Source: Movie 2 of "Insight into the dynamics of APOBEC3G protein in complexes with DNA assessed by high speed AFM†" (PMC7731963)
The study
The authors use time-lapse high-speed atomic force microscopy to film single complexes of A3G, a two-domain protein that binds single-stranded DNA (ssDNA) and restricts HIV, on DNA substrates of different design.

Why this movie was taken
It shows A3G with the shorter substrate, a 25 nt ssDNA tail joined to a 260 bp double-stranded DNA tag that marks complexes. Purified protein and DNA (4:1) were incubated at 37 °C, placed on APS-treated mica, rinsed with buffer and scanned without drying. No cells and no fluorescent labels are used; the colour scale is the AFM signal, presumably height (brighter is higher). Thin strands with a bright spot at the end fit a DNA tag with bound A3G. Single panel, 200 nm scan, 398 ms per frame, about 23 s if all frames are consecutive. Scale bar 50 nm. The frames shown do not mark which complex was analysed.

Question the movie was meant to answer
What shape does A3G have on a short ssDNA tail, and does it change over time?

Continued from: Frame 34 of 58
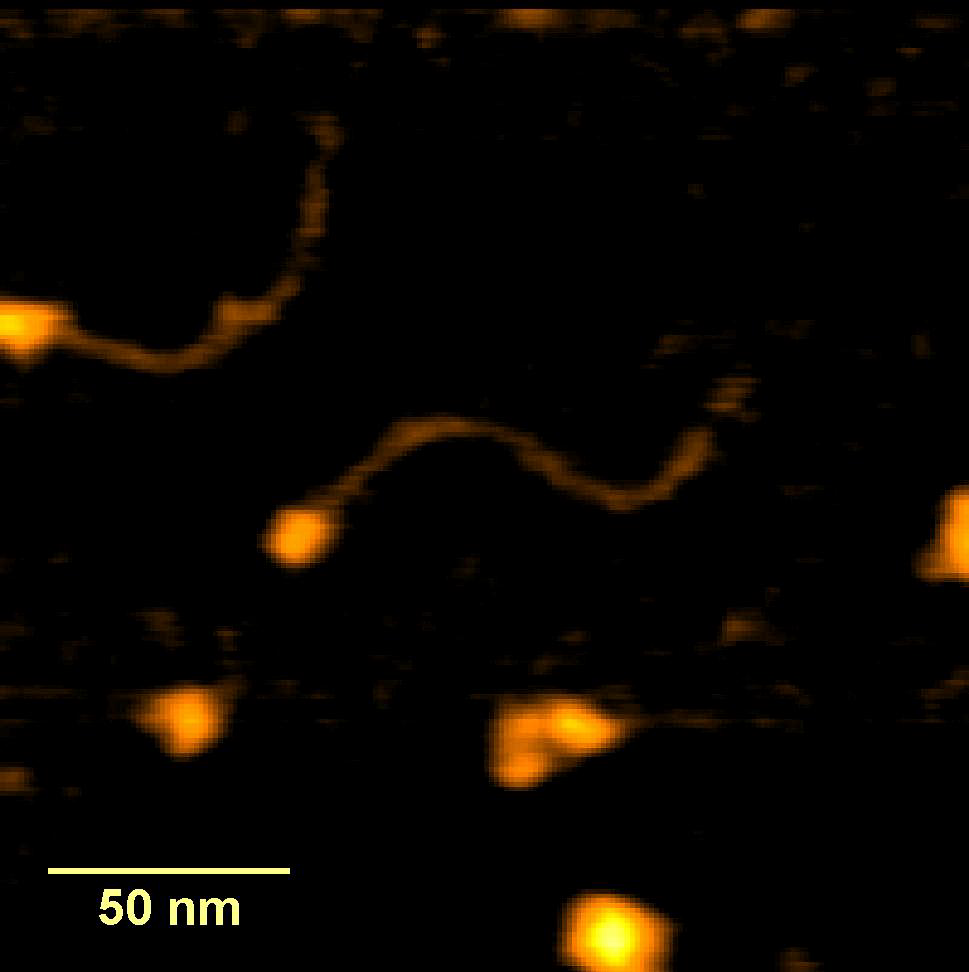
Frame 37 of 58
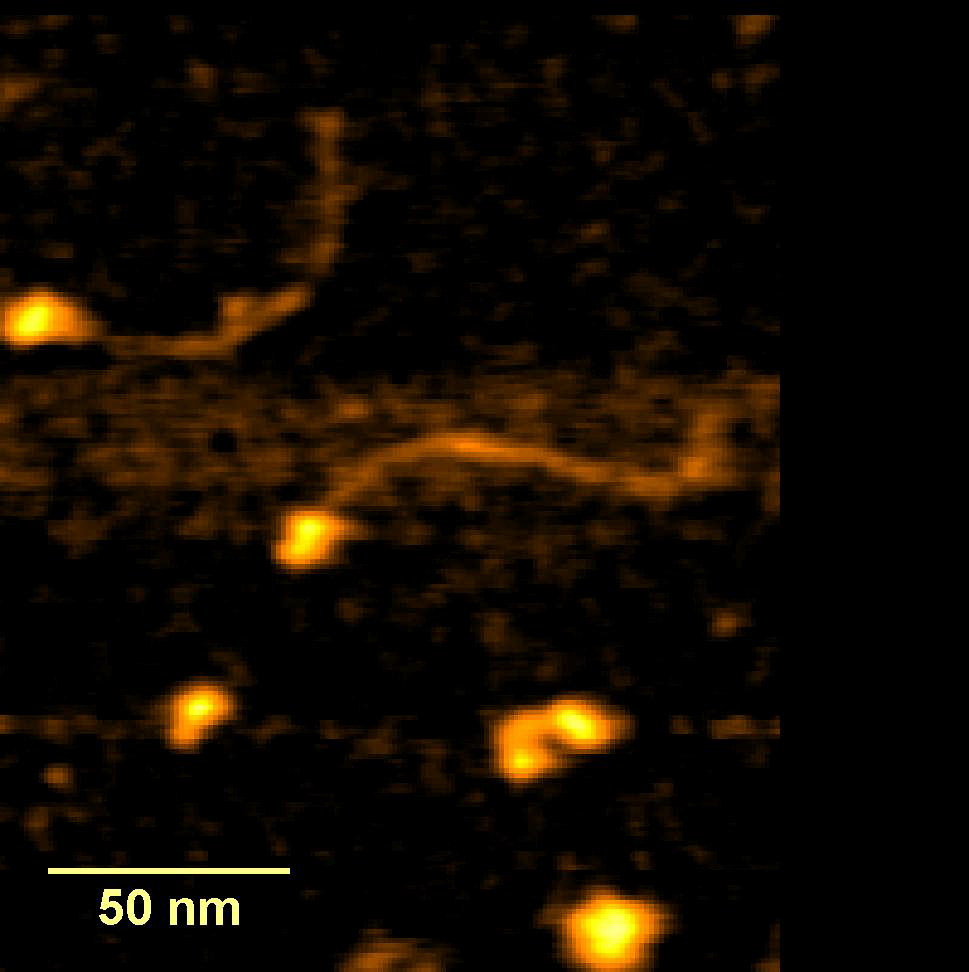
The lower A3G stays bound while its duplex keeps moving: the S-shape flattens at frame 35, bends sharply again at 36 and is flatter at 37, with its free end turned away from the protein's side. The strand stays about 100 nm long, so it is changing shape rather than being lost; thermal motion probably drives this, with some push from the scanning tip possible. This A3G is round at frame 34, elongated at 35–36, and at 37 has at most a slight waist with a single main peak. Untagged particles also look sharper in that scan, so this is no evidence of opening.

The same sharpening probably explains the deeper notch in the three-armed particle, whose hook otherwise holds. The free two-lobed particle does not clearly reopen, leaving the tethered-lobe idea untested.

The upper A3G keeps its unlooped tag. The low spur midway along that duplex lasts through all four frames. It has stayed at nearly the same spot on the mica since the first frame, while the DNA's free half took several paths, so it is more likely a small fragment stuck beside the DNA than a kink or a second full A3G.

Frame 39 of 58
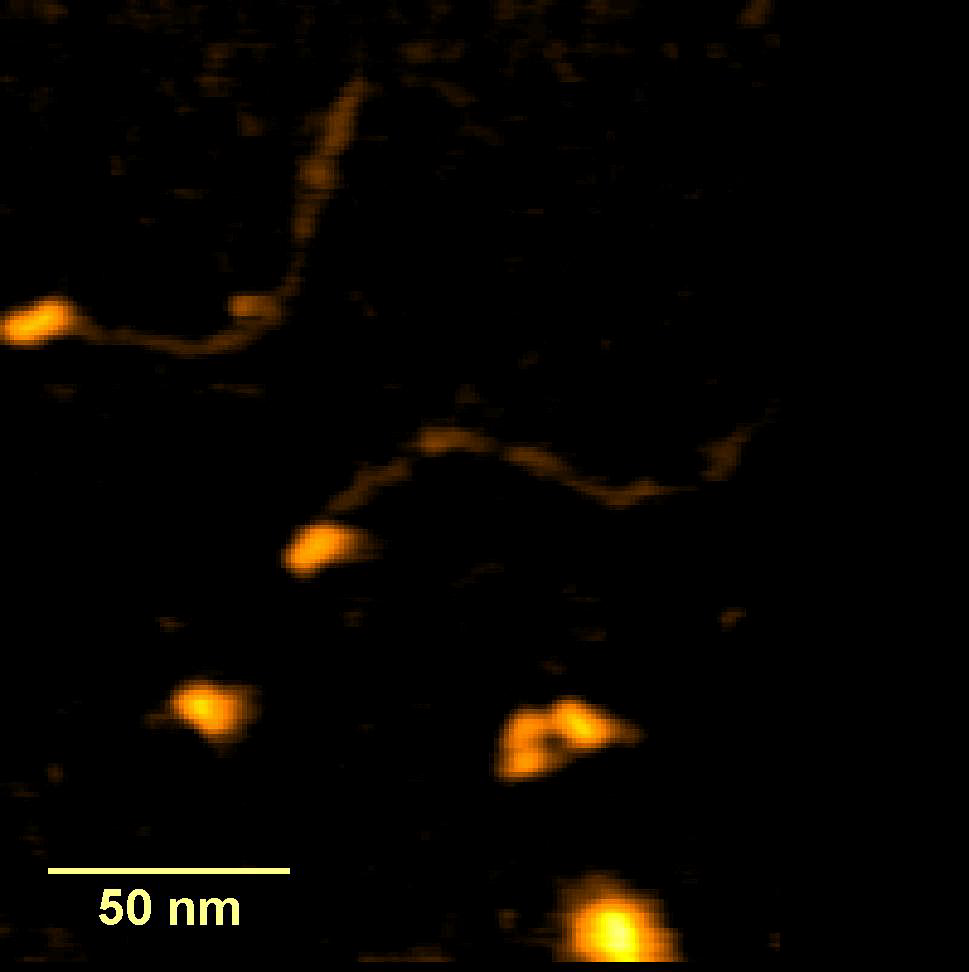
The lower A3G keeps its hold as a single globule. The slight waist at frame 37 gives way at 38 to an elongated body that lasts through frame 39, so it was not lasting domain separation. The faint flank at 39 also appears on untagged particles and probably reflects poor tip tracking in that scan. Its duplex keeps the same arched start, while the free end swings outward at 38 and reaches the scan edge, again consistent with thermal motion around an anchored protein.

The upper A3G also stays bound. Its duplex bends close to the low spur, which looks more like a small knob at 39. A small fragment fixed there could pin and kink the DNA, which would explain why the stretch between it and the A3G has moved so little. Folded DNA is less likely, because the spur kept its place while the duplex looped and opened again.

The free, formerly two-lobed particle remains closed: the faint arm at 38–39 is too low to be the earlier lobe. The three-armed particle's hook nearly closes around a gap at 39, suggesting its arms can approach each other, though this needs to persist.

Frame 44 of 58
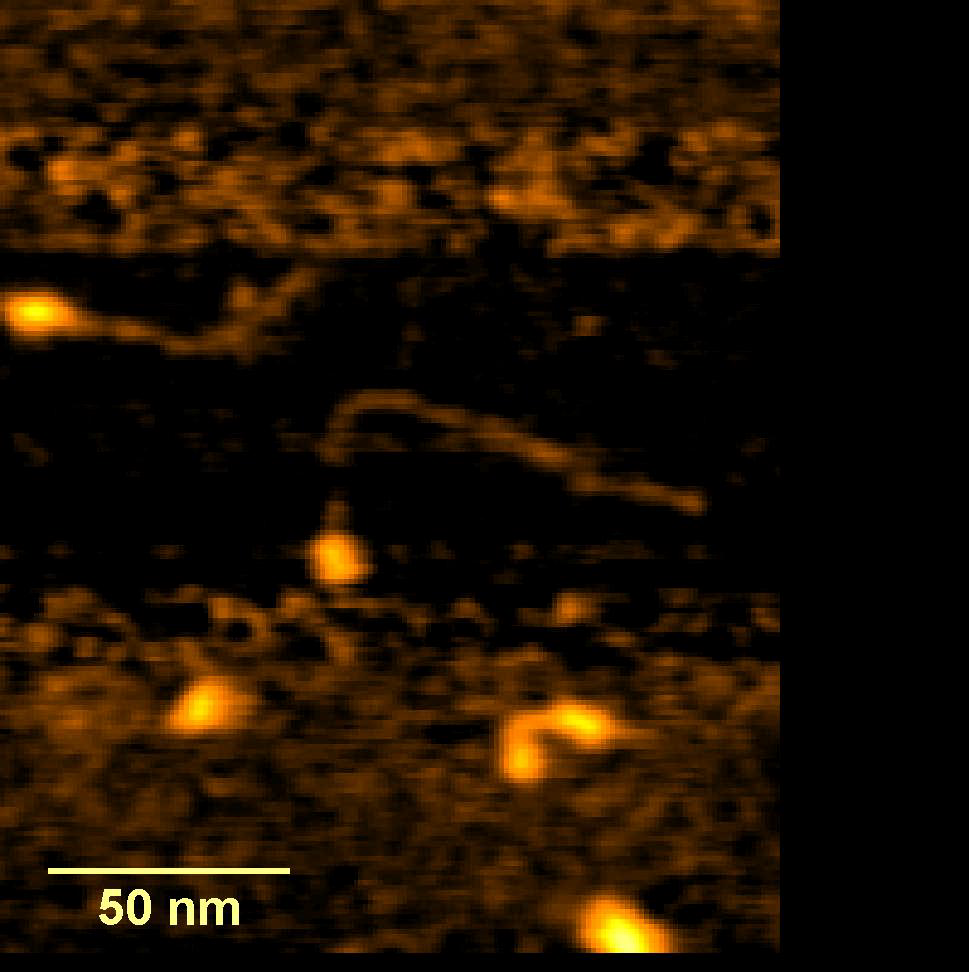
The lower A3G again serves as a pivot, and this time its duplex swings both ways. Between frames 39 and 40 the free end crosses about 150 nm to the upper complex's side, stays there through frame 43, then swings back by frame 44, each crossing within about 0.4 s. Such a reversal fits thermal motion on a flexible joint, though a push from the scanning tip cannot be excluded. At frame 43 the strand comes almost against the upper duplex, but parts from it by the next frame, so neither complex captures the other's DNA.

At frame 44 a gap separates the duplex from a short stub on the protein. The visible strand measures about 83–88 nm, and adding the gap and stub restores the roughly 100 nm path seen before the swing. The tag is therefore probably still tethered, the missing part being ssDNA tail or poorly tracked duplex in this noisy scan; release remains possible.

The lower A3G shifts only about 5 nm and alternates between round and elongated, never clearly two lobes. The three-armed particle's closure at frame 39 did not last. The free closed particle shows a notch between two spots about 7 nm apart at frame 43 only; lasting one scan, this is not a clear reopening. The upper duplex's knob persists.

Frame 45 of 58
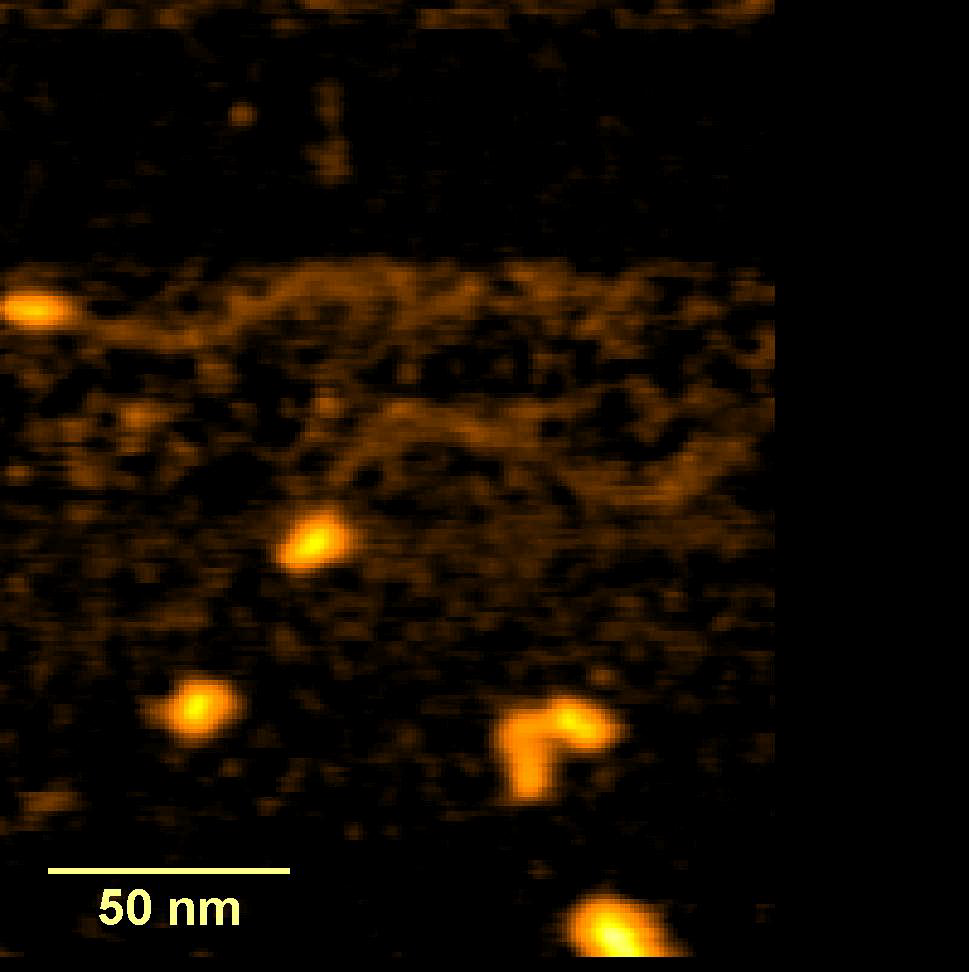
The lower A3G most likely still holds its DNA: the gap seen at frame 44 has narrowed rather than widened, with the duplex's near arm again pointing down to within about 5 nm of the protein. A released duplex could linger on the mica this close, but the renewed approach favours a tether through the ssDNA tail. The raised background in this scan hides thin DNA, so the last few nanometres cannot be followed, and it leaves frame 44's stub uninterpreted.

The duplex keeps its arched start while its far part sags and its free end turns up, a bending change consistent with thermal motion of weakly adsorbed DNA. The A3G shifts about 5–6 nm and goes from round to elongated, still one globule, so no domain opening accompanies the movement.

The upper A3G stays in place with its faint tag; the spur is not resolved here. The three-armed particle keeps its hook, and the closed free particle shows only a low bulge, not a reopened lobe.

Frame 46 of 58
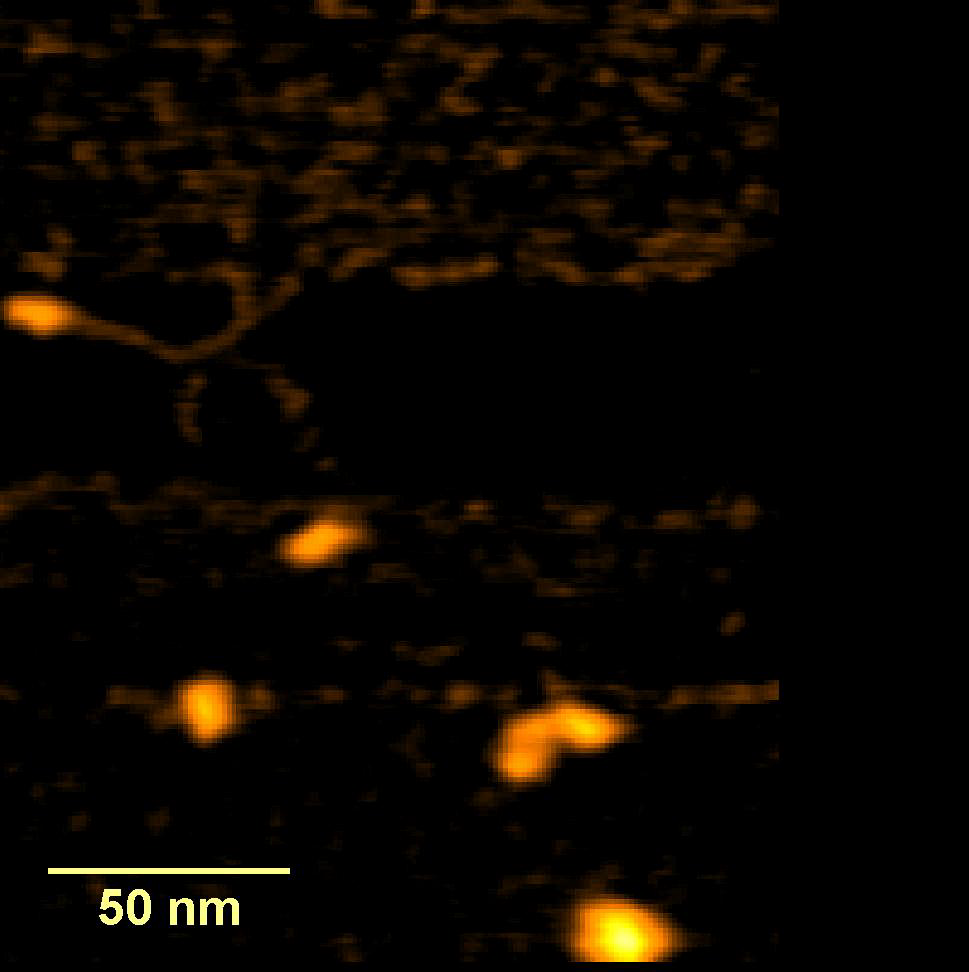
The lower A3G's duplex has probably swung back over the protein toward the upper complex. The region it occupied at frame 45 is now empty, although this scan does resolve the upper DNA nearby. Broken patches instead climb from just beyond the lower A3G to the upper duplex, with another short piece on their far side. If they are one strand, it forms an arch that touches or crosses its neighbour, as it nearly did at frame 43. That renewed swing about the same protein favours continued tethering over release, but roughly 10 nm next to the A3G remains untraced.

The upper A3G still holds its duplex, which now seems to fork about 40 nm from the protein. The fork lies where the small fixed knob has sat all along, so it is probably that knob with noise beyond it rather than branching DNA, and it is not evidence that the two complexes have joined.

The lower A3G hardly moves and stays one elongated globule, about 17 nm long, so no domain separation accompanies the DNA swing. The three-armed particle's hook shortens and rounds slightly; the free closed particle does not reopen.

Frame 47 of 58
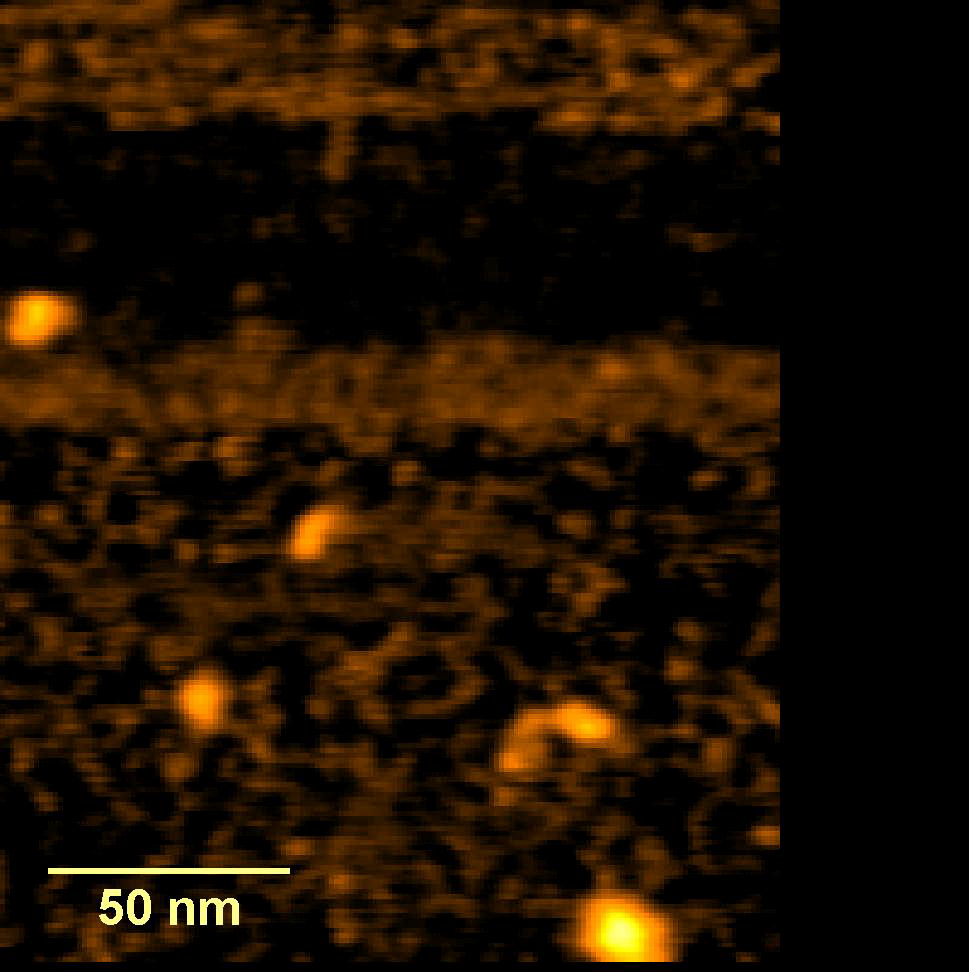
The A3G proteins stay anchored, but the state of their DNA cannot be read in this scan. Raised, uneven background hides most thin strands, so the missing duplexes are not evidence of release, and the crossing suggested at frame 46 remains untested. In the quieter strip beside the upper A3G, a short upright piece still stands where the far arm of its duplex lay through frame 43, and a low patch marks the fixed knob. That hints that at least part of this tag was still in place, with the stretch between them below detection.

The lower A3G shifts only about 2–3 nm and turns more upright, appearing as a shorter, slightly curved globule about 14 nm long instead of 17 nm. This probably does not mean its domains packed tighter, because the three-armed particle also looks thinner in the same scan. Two lobes are still not resolved.

The three-armed particle keeps its bent form, with its lower arm thinner and the hook more open, reversing the slight rounding at frame 46. The free closed particle remains one body.

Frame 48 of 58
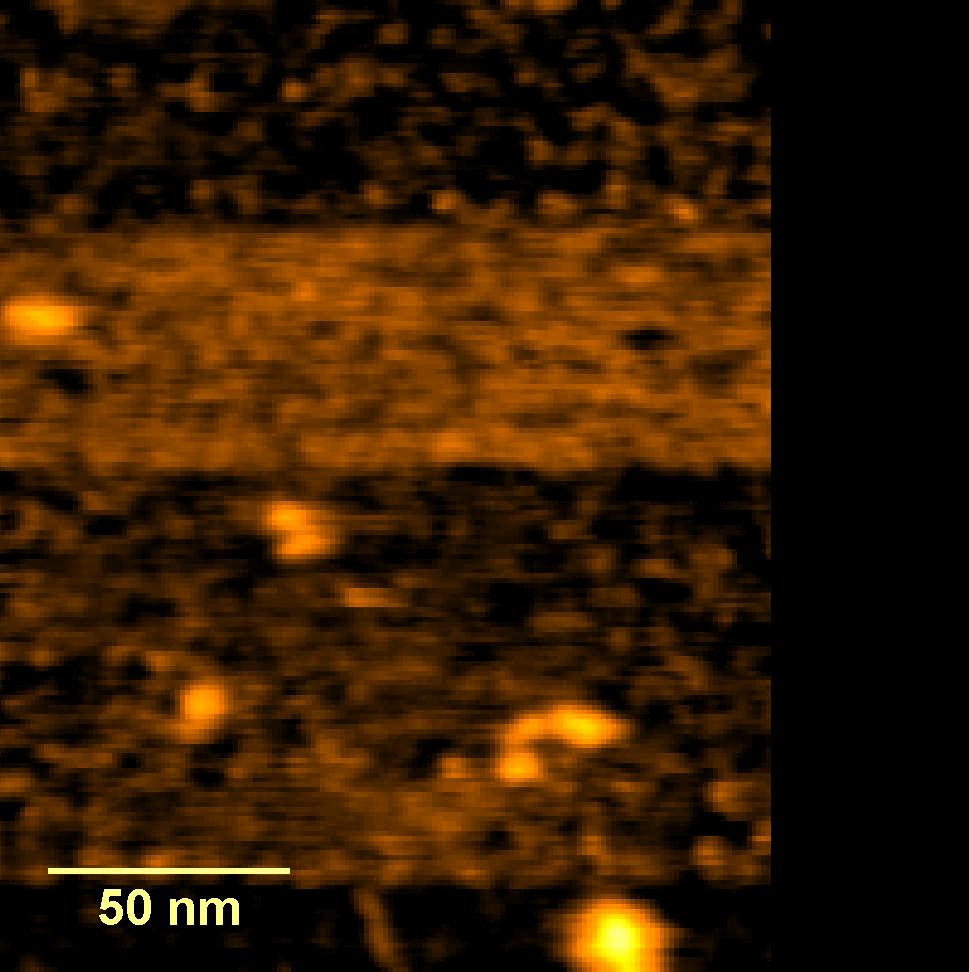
The lower A3G may be opening into its two domains. The curled globule of frame 47 now has a shallow notch between two similar bright spots about 6–7 nm apart, more distinct than the slight waist at frame 37. The closed free particle stays a single round body in the same scan, so sharper imaging alone is a weaker explanation. But that particle itself showed a one-scan notch of this kind at frame 43, the protein has shifted 3–4 nm, and the notch runs along the scan lines, so a small jump during scanning could mimic two lobes. It must persist to count.

The DNA remains largely hidden by the raised background. A thin strand appears near the tall particle, roughly 75–90 nm from the lower A3G; it could be this tag's far end after another swing, but it does not visibly connect and may be separate DNA.

The three-armed particle keeps its hook, its lower arm ending in a clearer knob, consistent with joined lobes. The upper A3G stays in place; its flattening within the noisy band is not interpretable.

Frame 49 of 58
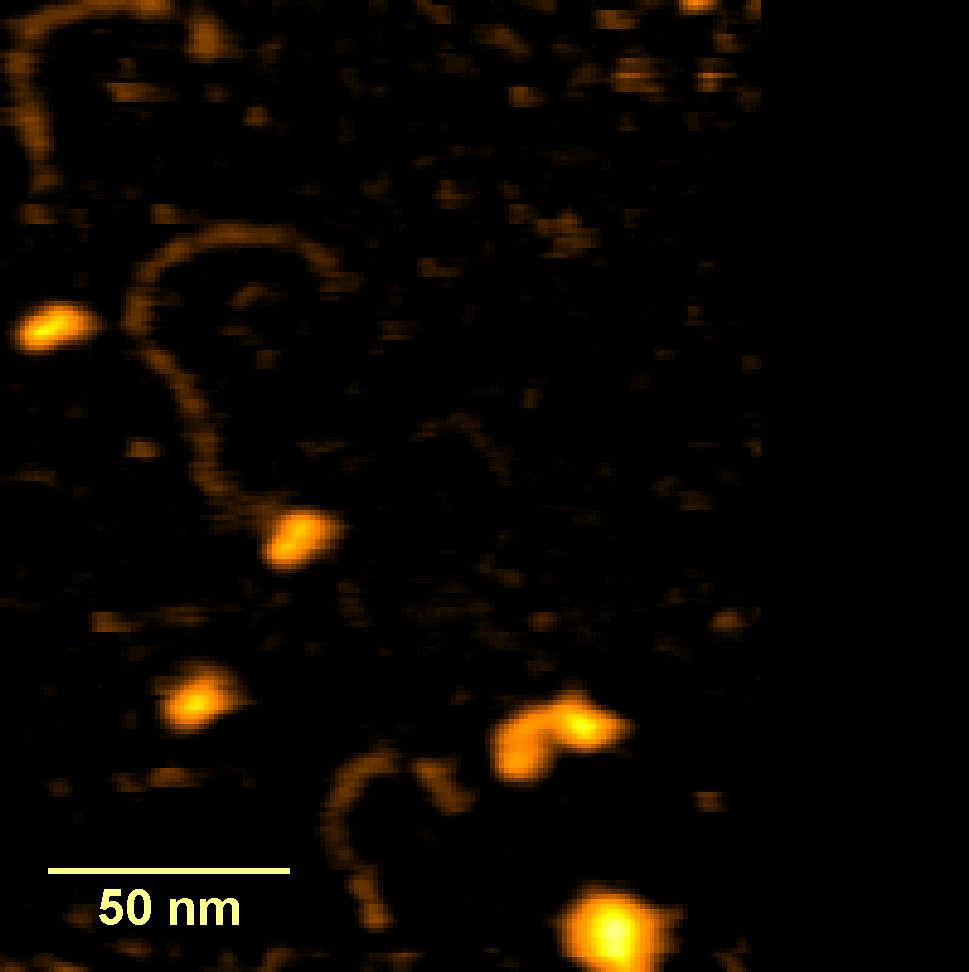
The lower A3G has kept its DNA: as the background clears, a duplex rises from the protein toward the upper complex and curls over at its far end. Its contour, roughly 105 nm, matches what this tag measured in frames 19–36, so one tag explains it; the excess over 88 nm may be extended ssDNA. This favours tethering through the earlier gaps.

Frame 48's notch is gone; the lower A3G is again one elongated globule, so lasting domain separation is not supported.

The upper A3G no longer shows its duplex. The path that DNA followed through frame 46 is empty, and only the small fixed knob remains where the duplex used to pass. The curling strand skirts the protein about 6–8 nm away, and a different duplex now ends roughly 20 nm from it; that one may be the released tag or newly arrived DNA. The noisy scans 47–48 hide the event. The grip may have failed by itself or under the tip, since high-speed AFM scanning can break protein–ligand bonds [PMC7496922]; a tag lifted off the mica but still tethered would also go unseen.

The strand near the tall particle is now a broken arch of about 60 nm reaching toward the three-armed particle, so it is probably separate, loosely adsorbed DNA rather than the lower tag's far end. That particle keeps its hook, without clear capture.

